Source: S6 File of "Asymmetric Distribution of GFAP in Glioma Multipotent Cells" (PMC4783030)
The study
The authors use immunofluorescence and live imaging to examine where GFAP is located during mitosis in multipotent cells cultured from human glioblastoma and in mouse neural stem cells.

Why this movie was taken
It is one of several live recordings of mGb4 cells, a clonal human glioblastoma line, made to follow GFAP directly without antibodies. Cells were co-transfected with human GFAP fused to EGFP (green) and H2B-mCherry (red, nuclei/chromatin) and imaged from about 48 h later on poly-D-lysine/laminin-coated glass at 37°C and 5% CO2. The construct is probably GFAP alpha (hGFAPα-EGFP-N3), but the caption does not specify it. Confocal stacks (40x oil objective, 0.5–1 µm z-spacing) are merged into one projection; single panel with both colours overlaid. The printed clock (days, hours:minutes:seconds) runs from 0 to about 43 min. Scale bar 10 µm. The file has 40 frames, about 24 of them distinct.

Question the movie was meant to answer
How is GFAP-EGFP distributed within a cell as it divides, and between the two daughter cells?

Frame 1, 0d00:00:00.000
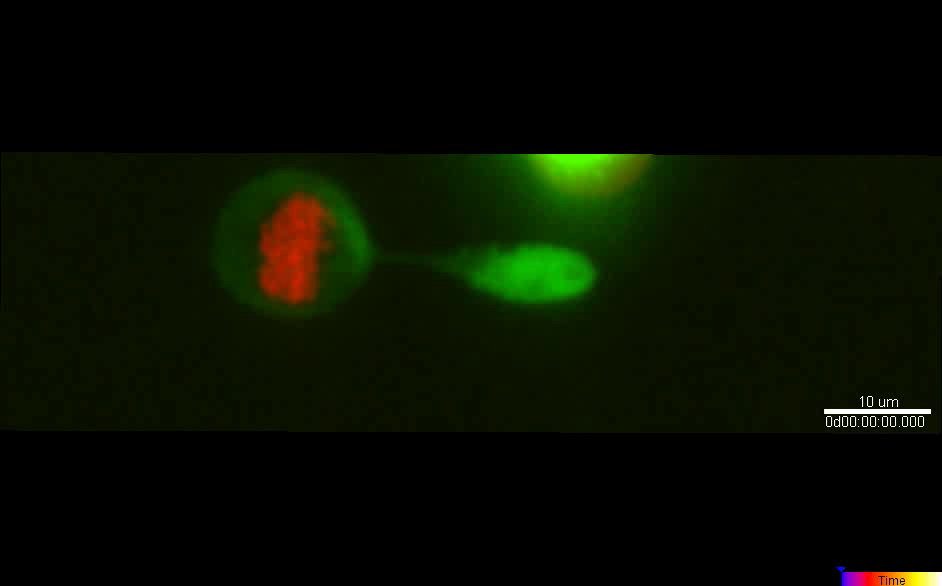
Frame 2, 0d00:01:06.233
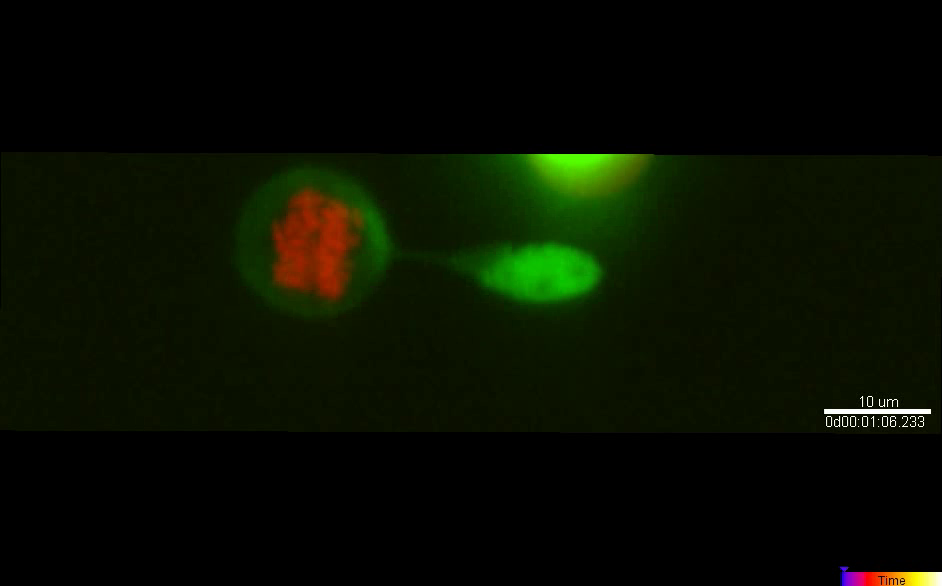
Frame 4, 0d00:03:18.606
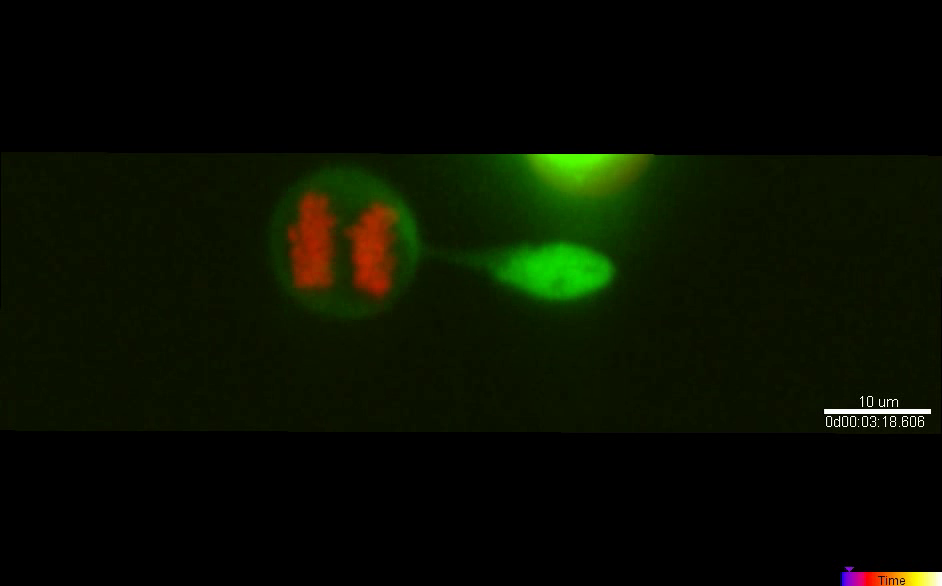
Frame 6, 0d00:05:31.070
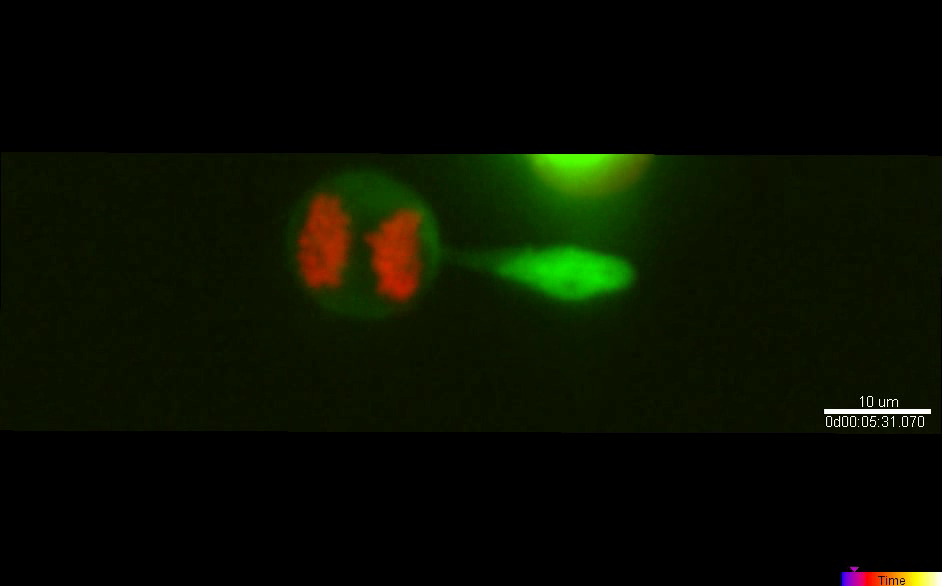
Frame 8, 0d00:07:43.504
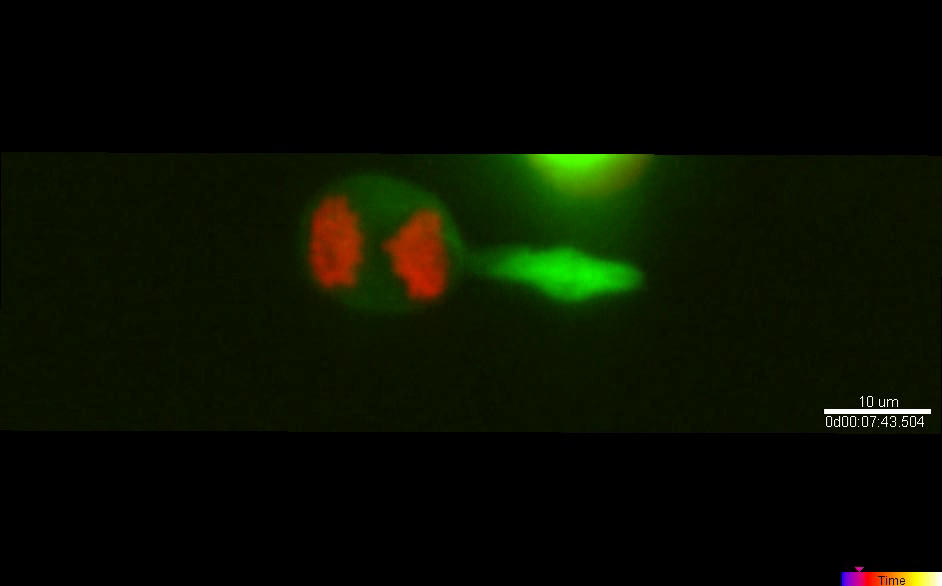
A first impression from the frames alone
GFAP is held outside the rounded body in a reservoir that does not even out during anaphase. Seen: the swelling remains far brighter than the body from the first frame, contains small dark spots that exclude GFAP-EGFP, and shows no visible equalisation through the strand in about 10 min. Established: mitotic kinases phosphorylate GFAP and favour filament disassembly. Inference: GFAP in the process may stay assembled because it escapes those kinases, or the narrow strand may limit exchange. Either way, unequal inheritance could follow from geometry, since the reservoir goes to whichever daughter takes the process, without active sorting between spindle poles. The dark spots could be organelles, so the swelling may also carry other cargo to one daughter.

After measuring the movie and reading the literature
A retained process hands its GFAP to one daughter
In one dividing glioma cell, a bright clump of the filament protein GFAP sits outside the rounded body in a leftover process, shows no net draining into the body before the cell divides, and ends up in the daughter on that side.

This rests on one cell, and the tests that would settle the cause (photobleaching, phospho-GFAP, a volume marker in the same cell, organelle dyes) were not done and cannot be run on the file.

What is seen: a glioma cell enters anaphase as a round body joined by a thin strand to a bright GFAP-EGFP swelling. Repeated frames leave eight distinct times over 14 minutes. At all eight the swelling is 4.4 to 5.9 times brighter than the body, after nearby glow is removed. There is no net evening out, and the swelling holds about half of the projected signal. It is not saturated. The dark spots are only 7-8% dips, one traceable through three frames, and do not show organelles.

The swelling has no H2B or nucleus-sized gap before contact and becomes cytoplasm and process of the near daughter. A retained process is the best reading. The gap closes from 12.8 um to contact by about 12 minutes, and the daughters then differ by 64-71%.

The first reader offered protected filaments or a narrow strand. By frame 10 the strand is a neck almost 5 um wide, yet the edge of the mass stays sharp and reaches only 6.3 um by 43 minutes. This favours slowly exchanging GFAP, but overlap in a projection could imitate open contact. Normal filaments and an overexpression aggregate cannot be told apart.

Some measurements go against a simple sealed store. Swelling signal rises about 13% to frame 8 while body cytoplasm falls about 11%, so exchange or focus change is possible. The mass then dims and spreads. The body also has its own crescent on the strand side.

None of five other movies clearly repeats it. S4 and S5 have the cap inside the rounded body, so an outside store is not the general route. Free EGFP in another cell is dimmer in its processes than in its body. One fixed Gb5 cell, stained for its own GFAP, has a bright bulb on a strand.

The paper reports unequal GFAP before cytokinesis but does not mention the swelling. One daughter keeping a thinned, varicose fibre is known in human radial glia, and shape setting unequal division is known in endothelial and neural crest cells. What is left as new is GFAP as the content of such a process, in one cell.

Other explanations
1. Soluble GFAP held back only by the narrow strand. For: strand about 1 um. Against: sharp edge after apparent broad contact, unless that contact is only overlap. About 15%.
2. Overexpression aggregate in the process. For: transfected, compact, little texture. Against: it spreads along the process (46 to 60 square um by frame 24), and an endogenous GFAP bulb on a strand is seen in 1 fixed Gb5 cell. About 15%; not separable from assembled filaments here.
3. A separate GFAP-positive cell or fragment. For: the strand is dim and near resolution, and the near nucleus looks two-toned where it overlaps the bright mass from about frame 18. Against: no H2B, no nuclear void, joined from the first frame, one nuclear outline at the end. About 8%.
4. Halo, saturation or thickness artefact. Against: unsaturated, halo 5-11 of about 130, and the swelling is narrower than the body. About 2%.
5. Polar sorting inside the body in addition. For: crescent on the strand side here and caps in S4 and S5. It can coexist with the best explanation; those caps could also come from processes retracted before recording, which is untested.

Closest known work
Nearest, opened: PMC5290330 (passages read). Human radial glia keep the basal fibre through mitosis; it thins to near invisibility except for varicosities, and one daughter retains it. Same: thin strand, swelling, one heir. Different: GFP-labelled cells in tissue, contents stream to the soma, no GFAP and no share measured.
Opened: PMC7619237 (passages read). Interphase shape kept in mitosis sets daughter size and determinant partitioning. Same: asymmetry from geometry. Different: endothelial and mesenchymal-like cells, Rab4 endosomes, no GFAP; here the body is round.
Abstract only: PMC1750924 (aggresomes go to one daughter) and PMC6744490 (vimentin at the mitotic cortex; tailless mutant can partition unequally).
Left as new: a GFAP-rich swelling outside a rounded mitotic body, holding about half the projected signal and passing to one daughter, in 1 live cell. My one search on mitotic GFAP phosphorylation found no direct paper; that point rests on established knowledge.

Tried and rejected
Dark spots by three methods: shallow and inconsistent; the a check method found one spot in one frame, so its negatives are weak. Neighbouring cell (red channel): unlikely, not excluded. Debris halo as source: rejected. Strand bottleneck as sole cause: unlikely, not excluded. Same layout in S4, S5, S7, S8, S11: no clear repeat.

